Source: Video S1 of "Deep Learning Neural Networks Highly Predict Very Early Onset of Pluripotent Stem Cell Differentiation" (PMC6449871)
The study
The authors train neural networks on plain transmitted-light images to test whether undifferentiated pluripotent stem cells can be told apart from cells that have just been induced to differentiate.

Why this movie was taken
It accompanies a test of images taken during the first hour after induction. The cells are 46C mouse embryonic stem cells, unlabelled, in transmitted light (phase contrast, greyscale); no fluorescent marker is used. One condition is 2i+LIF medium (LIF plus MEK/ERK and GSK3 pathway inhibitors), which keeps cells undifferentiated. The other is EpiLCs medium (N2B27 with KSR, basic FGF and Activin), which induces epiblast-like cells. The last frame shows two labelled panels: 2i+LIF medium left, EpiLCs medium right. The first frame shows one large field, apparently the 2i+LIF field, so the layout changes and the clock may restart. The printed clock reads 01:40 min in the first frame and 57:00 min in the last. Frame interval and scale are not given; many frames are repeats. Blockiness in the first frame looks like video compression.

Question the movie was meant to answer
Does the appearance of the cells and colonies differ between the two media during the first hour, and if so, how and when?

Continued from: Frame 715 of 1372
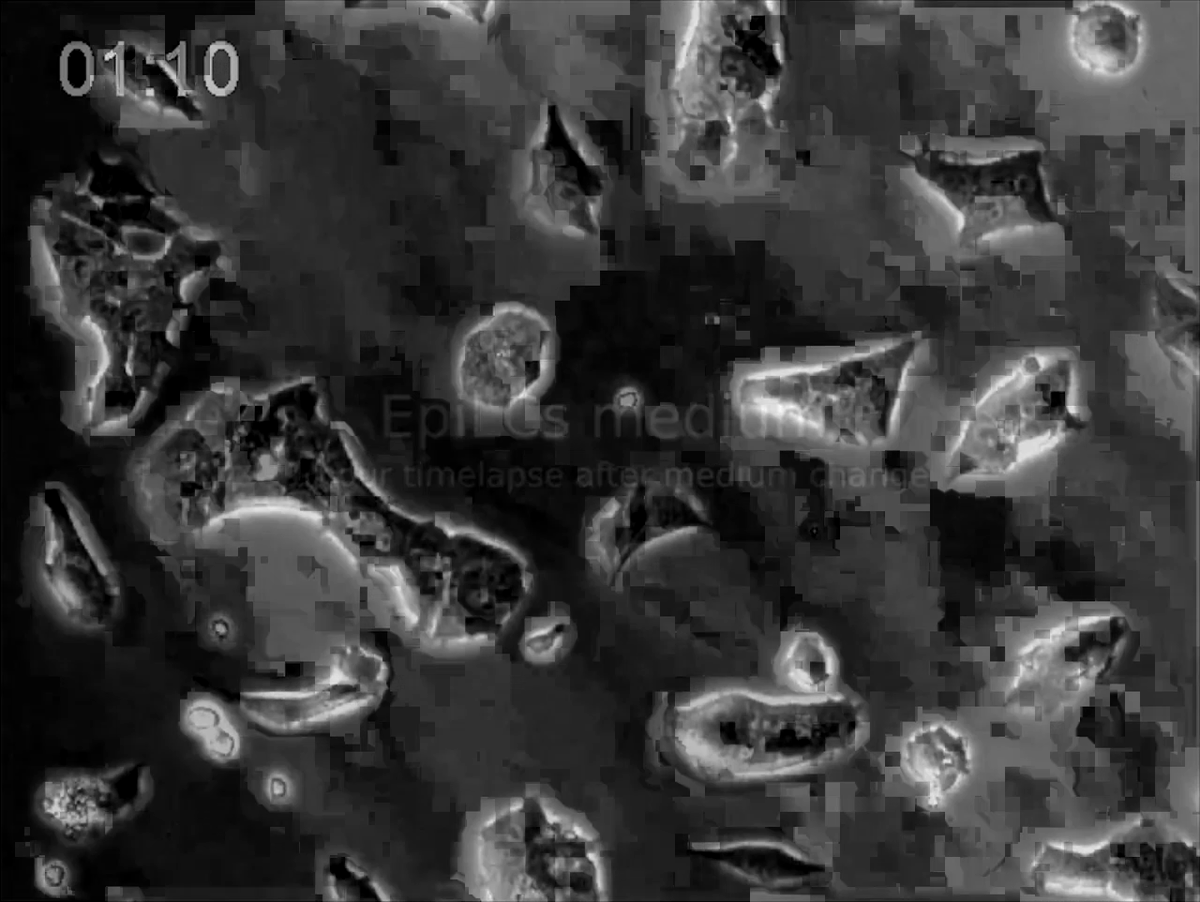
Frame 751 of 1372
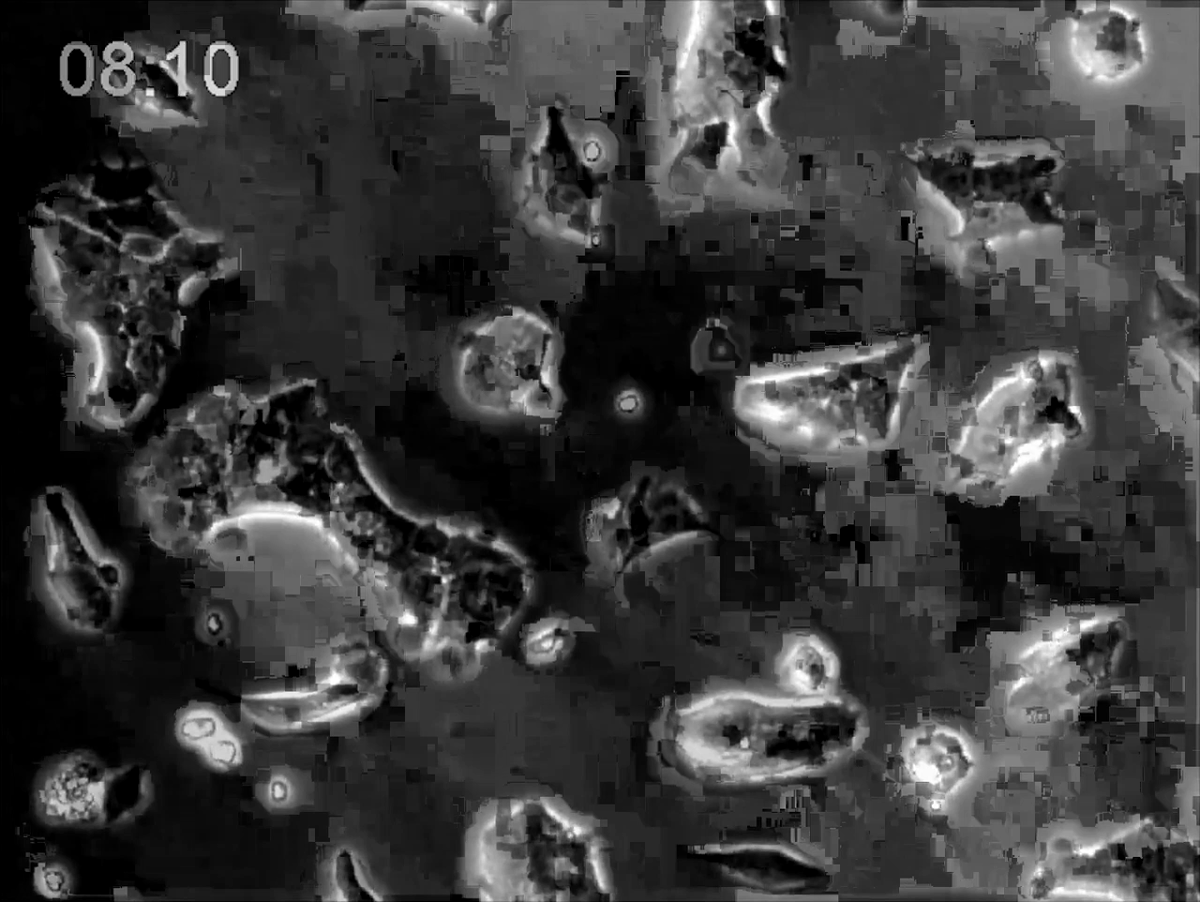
Several clusters and cells begin to push out their margins within minutes of meeting EpiLCs medium, the first change here that leans in one direction. From about 4 to 5 minutes, the cluster at the top extends its ragged lower end into flatter feet. The long bent cluster loses the bright halo along the lower stretch of its inner edge, where a dark lobe bulges out, while the upper arc of that edge stays taut. The oval cluster beside the wedge-shaped one adds lobes on its flank and fills out its pointed lower end. Such thin, low-halo edges are probably lamellipodia, built by Rac-driven actin branching. FGF receptor signalling with released ERK would fit this speed, but so might released GSK3, which lowers membrane tension in other work (PMC7875115), or insulin in the serum replacement acting through PI3K.

The response is uneven. The central round cluster gains only one small corner, and other round cells stay round, so already anchored cells, not the round ones I favoured, spread first. Compression blurs these edges, so persistence is the test.

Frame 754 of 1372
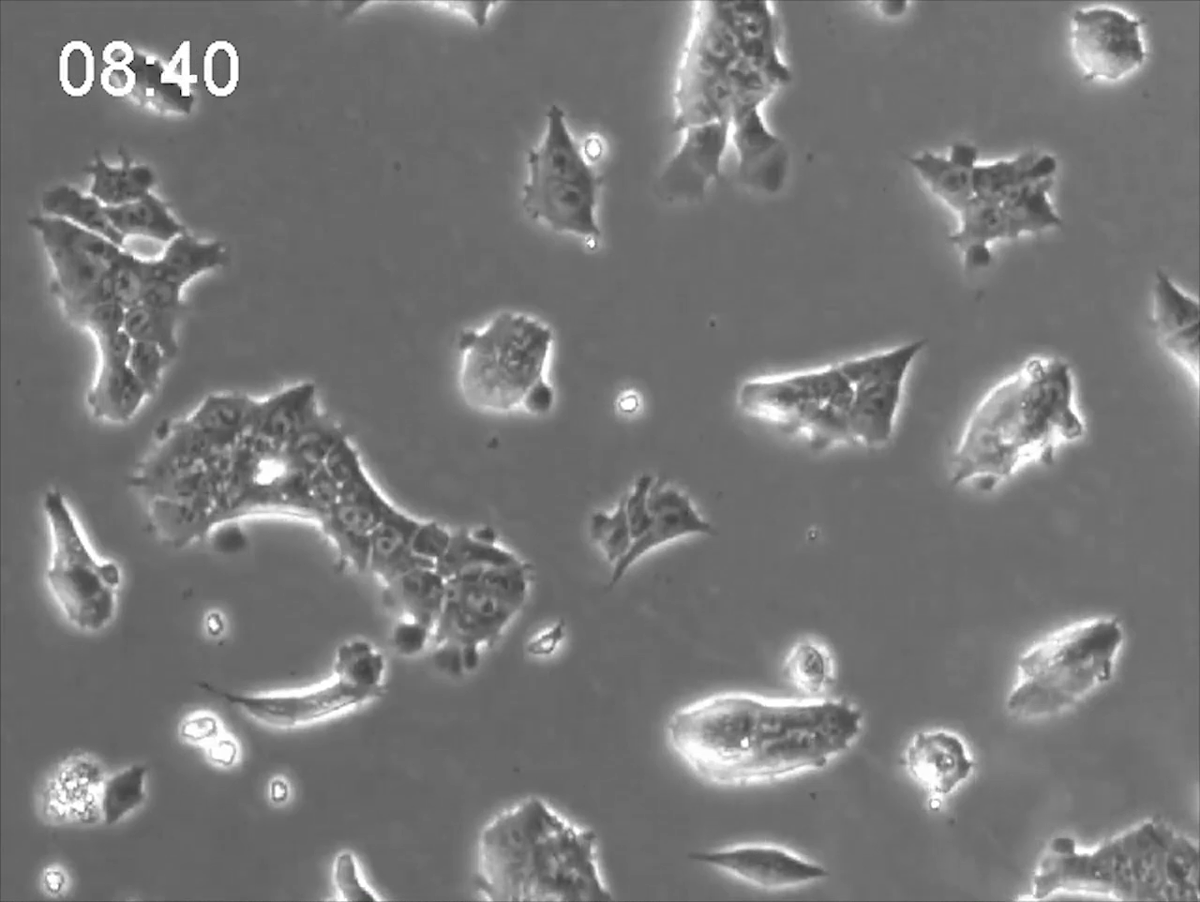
The EpiLCs-medium cells probably move little in these 30 seconds, but the compression clears and shows what they have been building: broad, flat, phase-dark lobes at their margins. The top cluster's feet are confirmed as two wide sheets, and similar lobes project from the upper-right cluster, both ends of the long bent cluster and opposite sides of the central rounded one. At 00:30 these clusters had smooth, haloed outlines apart from the top one's ragged end, so most of the lobes have formed in about eight minutes. They fit lamellipodia built by Rac and Arp2/3-driven actin branching, and differ from the spikes and tails that dominated the 2i+LIF field, though the most rounded, knob-like ones could also start as pressure-driven blebs. Nothing here assigns them to FGF, released ERK, released GSK3 or insulin.

The central rounded cluster protrudes too, and the round cell in the upper right corner carries thin spikes, so the response is not confined to angular cells. In the long cluster the upper inner arc remains taut and bright with one small lobe, while its lower stretch has given up its halo and lobed outward. The upper-right cluster consists of several tightly joined cells, so lobes form while cell-cell adhesion holds.

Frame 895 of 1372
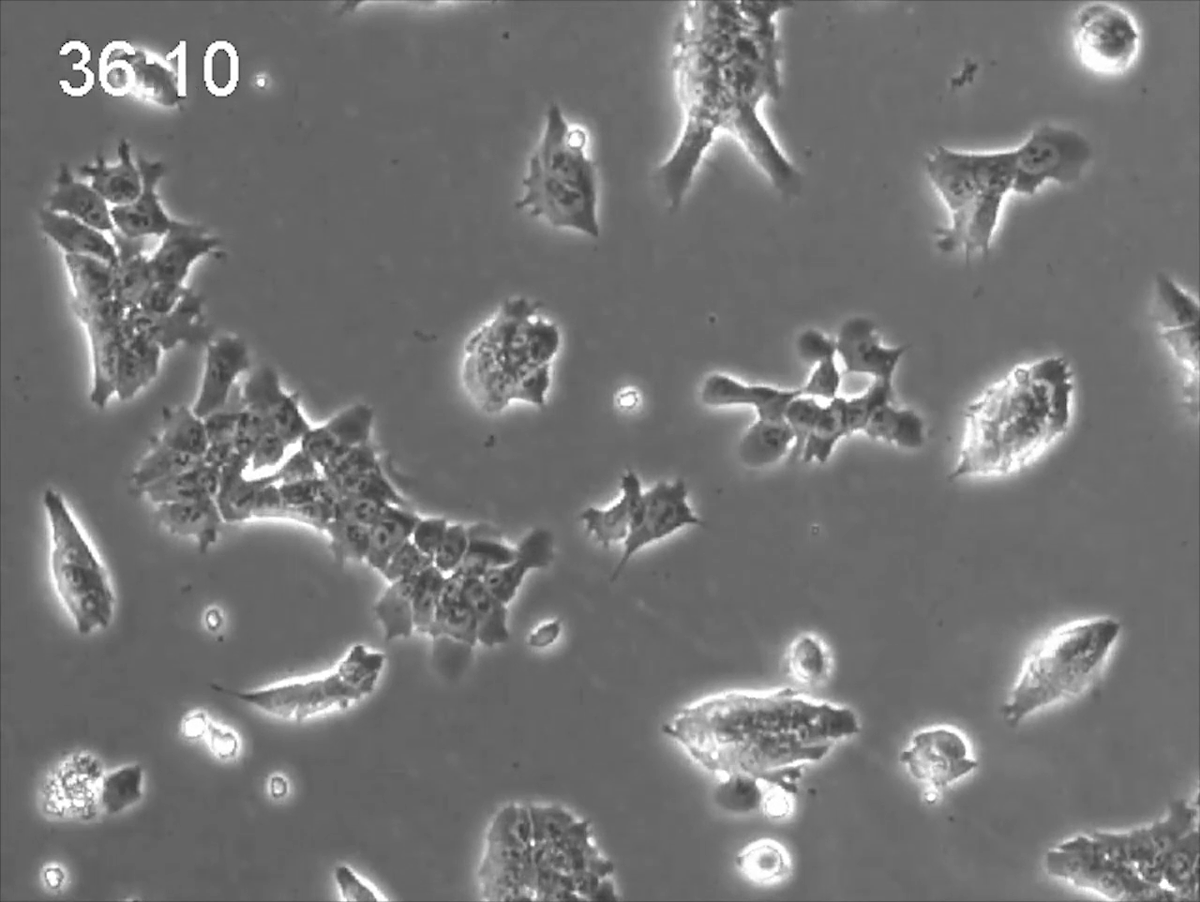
The cells in EpiLCs medium now loosen as groups while still protruding, which is the shared, sustained shift that the 2i+LIF field lacked. The early lobes last: the one on the long cluster's inner arc is still there 13 minutes later with a ragged margin, and in the upper-right cluster a cell body moves into its lower lobe. Blebs usually shrink back within one or two minutes in other work (PMC4632591), so actin-filled, attached lobes are more likely. The wedge-shaped cluster changes most: from about 20 minutes its taut edges give way to rounded, flat lobes, and by 36:10 it is a radiating star with open substrate between its cells. In the long bent cluster the internal gap lengthens and one cell reaches toward the cluster above. The whole field sharpens abruptly between 19:10 and 19:50, probably a refocus, so crisper cell boundaries there are not all loosening. The top cluster's two sheets draw out into legs, as if lamellipodia lead while actomyosin narrows the cell behind.

Twenty minutes is probably too fast for new transcription to drive this. Rac activity and altered E-cadherin junctions, downstream of FGF, released ERK or GSK3, or insulin, are likelier. The response stays uneven: the large oval cluster below centre only tapers and adds a lobe from about 29 minutes, while the bottom spindle cell draws in its tails from about 23 minutes and rounds up by 30, perhaps entering mitosis or detaching.

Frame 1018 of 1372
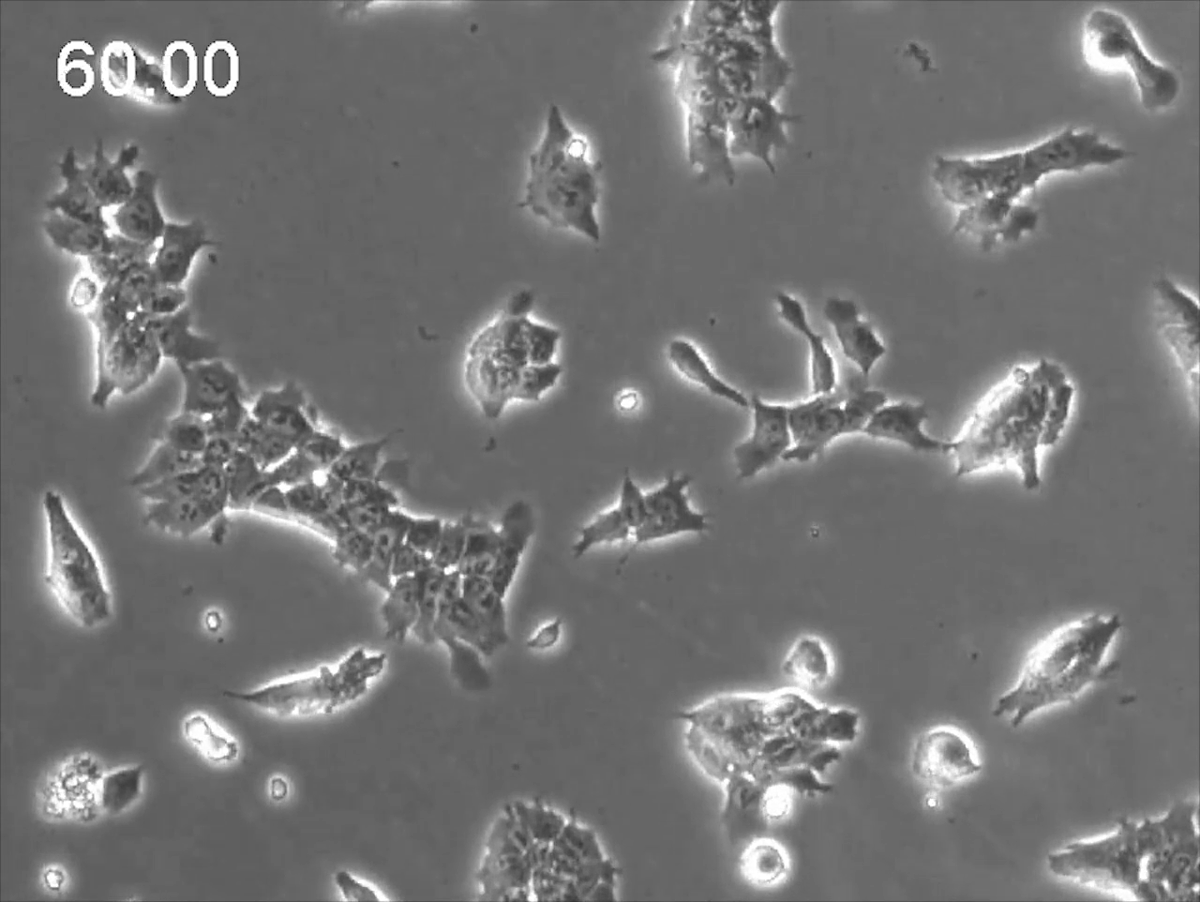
The EpiLCs-medium cells now turn loosening into individual motility, while adhesion is rebuilt elsewhere. In the star-shaped cluster, cells draw outward until one upper cell is nearly or fully separate and another trails a thin tether. By about 54 minutes, its rightmost cell reaches the neighbouring oval cluster. Leading protrusion with actomyosin pulling against weakening junctions would explain this. The round cell in the upper right corner, which had lost its early spikes by about 36 minutes, grows one new spike near 39 minutes that widens into a foot from about 46 and elongates, so round cells can respond, only later. The large oval cluster below centre also opens late into distinct cells. On the outer flank of the upper-left cluster one cell rounds up brightly from about 52 minutes and stays round without dividing, perhaps preparing for mitosis or being shed.

Separation is not one-way. The long bent cluster joins the one above by about 44 minutes and its internal gap nearly closes, so that gap did not mark lasting dispersal; the top cluster's legs shorten into spiky margins. The shared shift is therefore towards flatter, more dynamic cells with remodelled contacts. It exceeds the 2i+LIF fluctuations, but shows altered behaviour, not acquired epiblast-like identity.

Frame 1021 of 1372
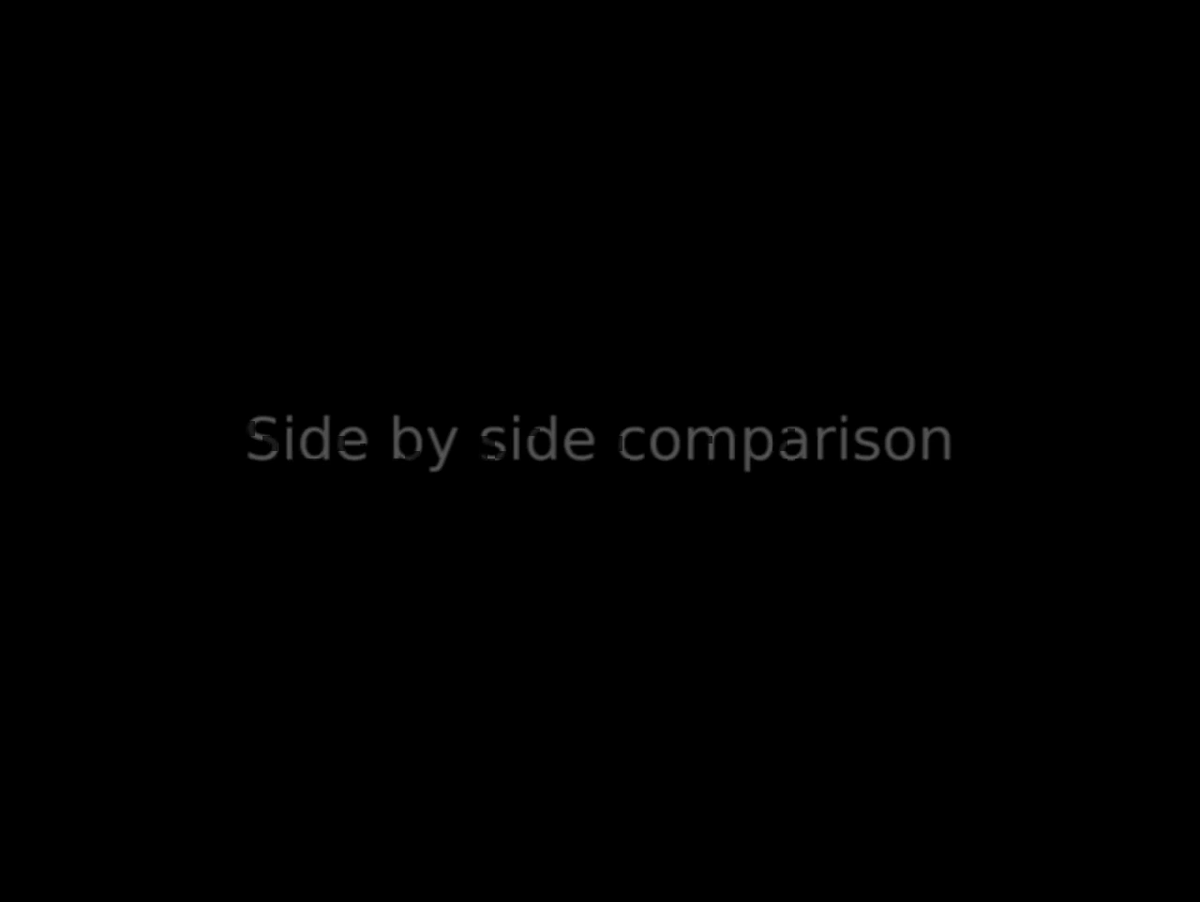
No cells are visible in this interval, so it adds nothing about their behaviour; the movie turns to showing the two conditions together. These are probably the same two fields replayed, in which case agreement with my earlier notes would not be independent replication.

The comparison can still test timing. If loss of the inhibitors and added FGF drive actin remodelling, cells in EpiLCs medium should gain broad, flat lobes within the first minutes to tens of minutes and then loosen and rearrange their contacts, while cells in 2i+LIF at the same clock time mostly extend and retract spikes and tails, with only an occasional cell flattening. Differences already present at the start would instead reflect density or plating. Even a clear divergence could not separate FGF and released ERK from released GSK3, from insulin or other serum replacement components, or from the medium change itself, unless the 2i+LIF cells also received fresh medium, which is not stated.

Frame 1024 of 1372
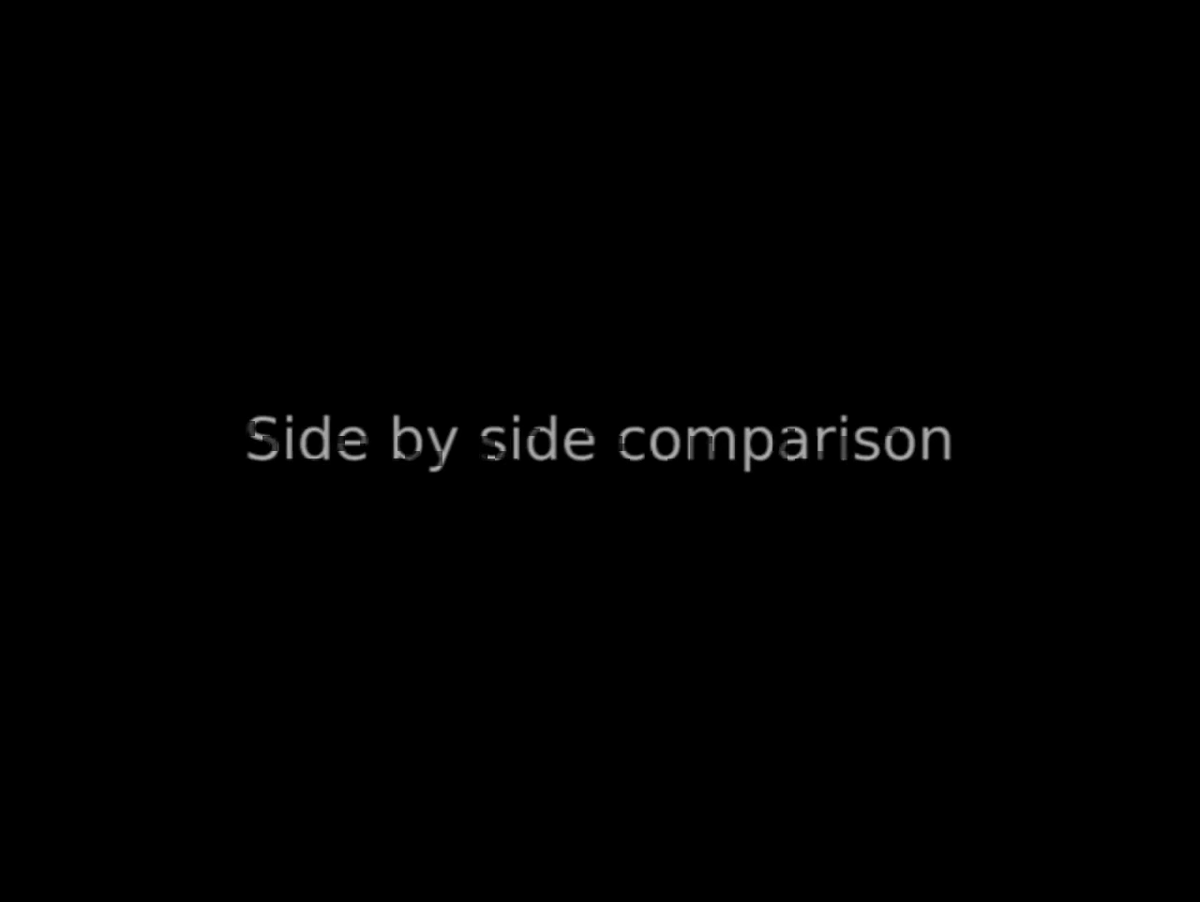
The cells remain out of view while the comparison title brightens, so this interval tells us nothing new about either population, and the predictions from the last note stand untested.

Limited spreading does occur while MEK/ERK is inhibited, as the pear-shaped 2i+LIF cell showed. The difference to look for is therefore one of degree, namely how many cells form broad, flat lobes, how long these last, and whether contacts between cells then rearrange.

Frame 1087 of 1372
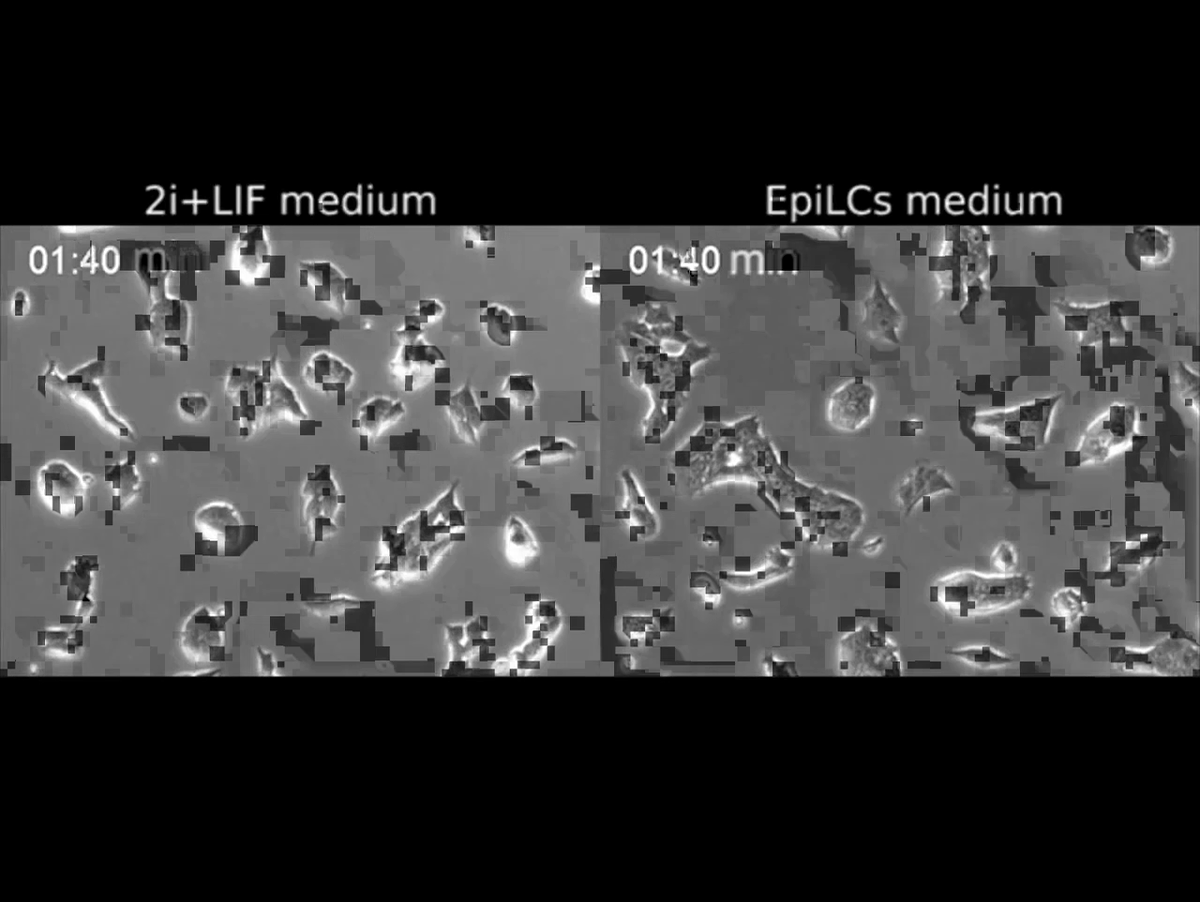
The two populations already differ somewhat before the new medium is likely to have reshaped many cells. At 00:30 both fields are briefly sharp. In 2i+LIF most cells are small, compact and strongly haloed, as expected of thick, barely spread cells, although the large elongated cluster and several others are angular and carry spikes. In EpiLCs medium some groups are larger, and the long bent cluster and central rounded one show thinner halos and grainy interiors, suggesting flatter cells. Cells cover a similar share of each field, about a fifth, so grouping rather than overall density differs. Prior attachment probably explains much of this, unless the medium change preceded clock zero by some minutes.

The EpiLCs-medium margins are smooth at this point: the long bent cluster, the central rounded one, the wedge and the upper-right cluster carry no broad, dark lobes, and only the top cluster has a ragged, slightly splayed end. Lobes seen later on the others must therefore be new.

The labels and recognisable clusters show that both fields are replays, so this is not replication. Cell size and flatness alone cannot measure induction: a classifier could use that starting difference. Each field must be judged by its change from here. By 01:40 compression blocks again hide thin edges.

